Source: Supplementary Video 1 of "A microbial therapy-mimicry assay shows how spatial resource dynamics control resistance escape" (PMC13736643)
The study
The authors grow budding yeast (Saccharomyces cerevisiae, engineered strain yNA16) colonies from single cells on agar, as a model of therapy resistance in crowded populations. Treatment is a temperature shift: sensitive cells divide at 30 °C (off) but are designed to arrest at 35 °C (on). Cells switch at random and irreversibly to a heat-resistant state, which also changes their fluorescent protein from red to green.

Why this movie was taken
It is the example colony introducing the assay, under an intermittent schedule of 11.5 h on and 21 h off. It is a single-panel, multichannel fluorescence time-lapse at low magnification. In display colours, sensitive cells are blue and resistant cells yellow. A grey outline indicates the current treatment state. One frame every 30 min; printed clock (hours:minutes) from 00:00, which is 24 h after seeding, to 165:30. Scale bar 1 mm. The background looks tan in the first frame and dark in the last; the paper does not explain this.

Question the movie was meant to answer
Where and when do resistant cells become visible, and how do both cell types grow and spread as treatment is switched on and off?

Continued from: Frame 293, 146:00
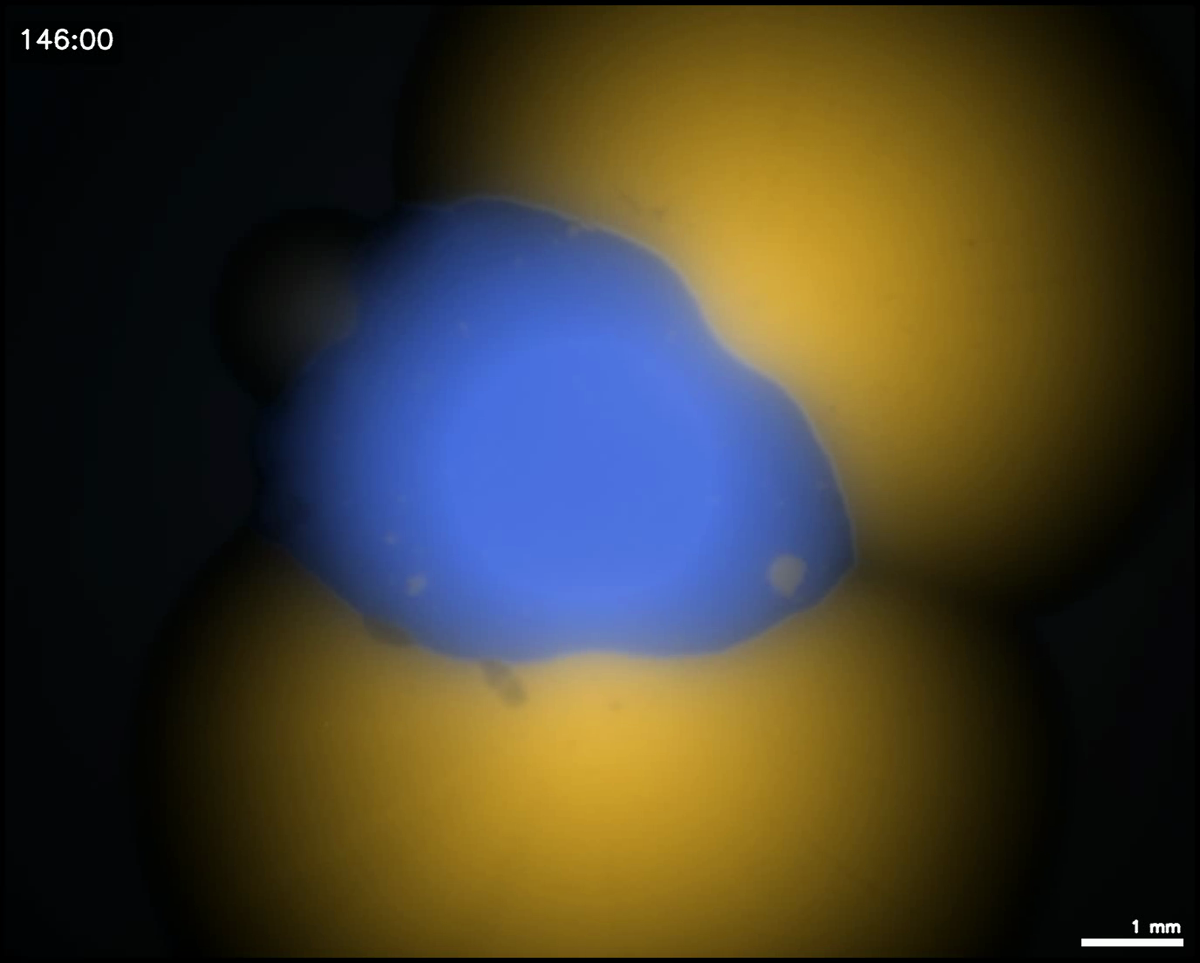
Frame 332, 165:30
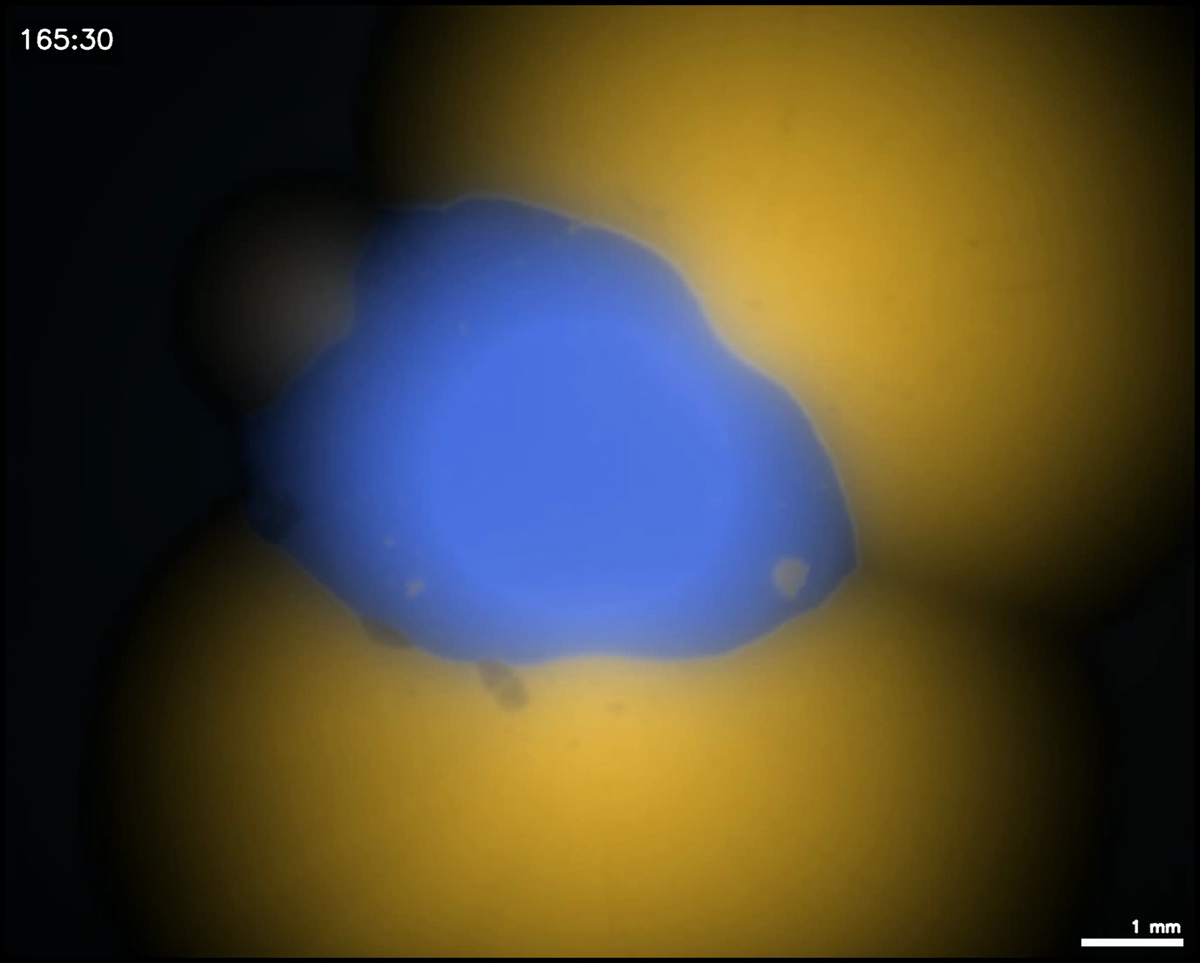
Resistant cells have nearly enclosed the sensitive population during a fifth heating, with the outline present from 148:00 to 159:30. The young rim lineage widens from about 1.9 to 2.4 mm and advances roughly 20 µm per hour throughout, even late in heating, when sensitive cells normally stall. This is functional evidence that it is resistant. Its two markers nonetheless remain weak and nearly equal, although the older clones were strongly resistant-marked when no wider, so thinness alone is a poor explanation. A similar weakly double-signalled lineage expands under uninterrupted heat in another colony of this study, so escape without the usual marker change is plausible. It now appears to meet the second clone, closing the sliver between them.

The last substantial sensitive gap shrinks from about 1.2 to 0.8 mm. Its rim gains only about 0.1 mm. A patch there, weak in sensitive-cell signal since before this interval, stays dim while its surroundings brighten, and the bump clone now reaches its outer side; it could be thin growth or an unusual clone.

The large clones' flanks still advance about 20–25 µm per hour, while the enclosed lineage scarcely grows. Over the whole movie, lasting access to open agar, as well as resistance, separates expanding lineages from trapped ones.

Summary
Budding yeast cannot crawl, so each lineage spreads only by dividing and pushing its neighbours. Sensitive cells first spread at about 70–75 µm per hour, probably through a fed rim band of fixed width. Heat began at 18:00, and their edge slowed from about 21:00 and nearly stopped by 28:30. Two resistant rim lineages became clear around 26:00 and reached open agar while their neighbours stood still. The sensitive rim restarted only about 18 h after each of the first two heatings, by 48:30 and near 80:00, a few hours before heat returned at 50:30 and 83:00, so its brief spread overlapped the next heating; after the later heatings it regained less. The resistant clones kept advancing through heat on and off, initially at about 55–65 µm per hour and finally at 20–25. They appeared to seal one sensitive flank by 111:30. A dim new lineage appeared on the far flank from about 98:00, bulged from 102:30, and by 165:30 expanding lineages had nearly enclosed the sensitive population. A resistant lineage starting about 0.25 mm behind the edge grew to only about 0.35 mm.

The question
The movie answers this clearly for visible clones and partly for their origin. Probable resistant flecks are first seen in the interior (from 18:00 and about 20:30) but never expand. The first that grow become clear within 0.2 mm of the edge, about 8 h into the first heating (26:00; well developed at 34:00). More flecks appear behind the edge from 37:30, and a further rim lineage emerges from about 98:00. Sensitive cells spread freely before treatment, then mainly in brief episodes around the start of later heatings (54:00, 90:30). Resistant cells with open agar grow outward and around the shoulders in both states (48:30, 90:30, 165:30), whereas interior ones stay small. The moment of switching is invisible, because a clone must grow before it is seen. This movie alone cannot judge intermittency, but in a companion colony given one 14-h pulse the recovered sensitive rim spreads on and traps several resistant clones.

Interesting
First, sensitive cells need roughly 18 h to resume spreading after heating, and their rim then turns scalloped. The same lag in the single-pulse colony shows that reheating does not trigger the restart. It could mean slow rebuilding of the blocked function or survival of only some cells. The lag is well supported, its cause is not. Single-cell imaging and viability plating after heat pulses would separate these.

Second, the late lineage grows under heat yet shows weak, nearly equal signal of both markers, unlike the older clones at similar size. A similar lineage expands in a colony under continuous heat. Thinness alone seems unlikely; a different escape route, such as a mutation without normal marker switching, is possible. Picking cells for genotyping, heat-growth tests and calibrated fluorescence would decide.

Third, the lineage starting 0.25 mm behind the edge grew most, one at about 0.45 mm roughly doubled its width to under 0.2 mm over the movie, and those about 1 mm deep did not grow. A gradual limit with depth, set by food or mechanical confinement, is possible, but a few clones are weak evidence. Inducing switching at chosen depths, with varied glucose or removal of the cells outside the clone, would test it.

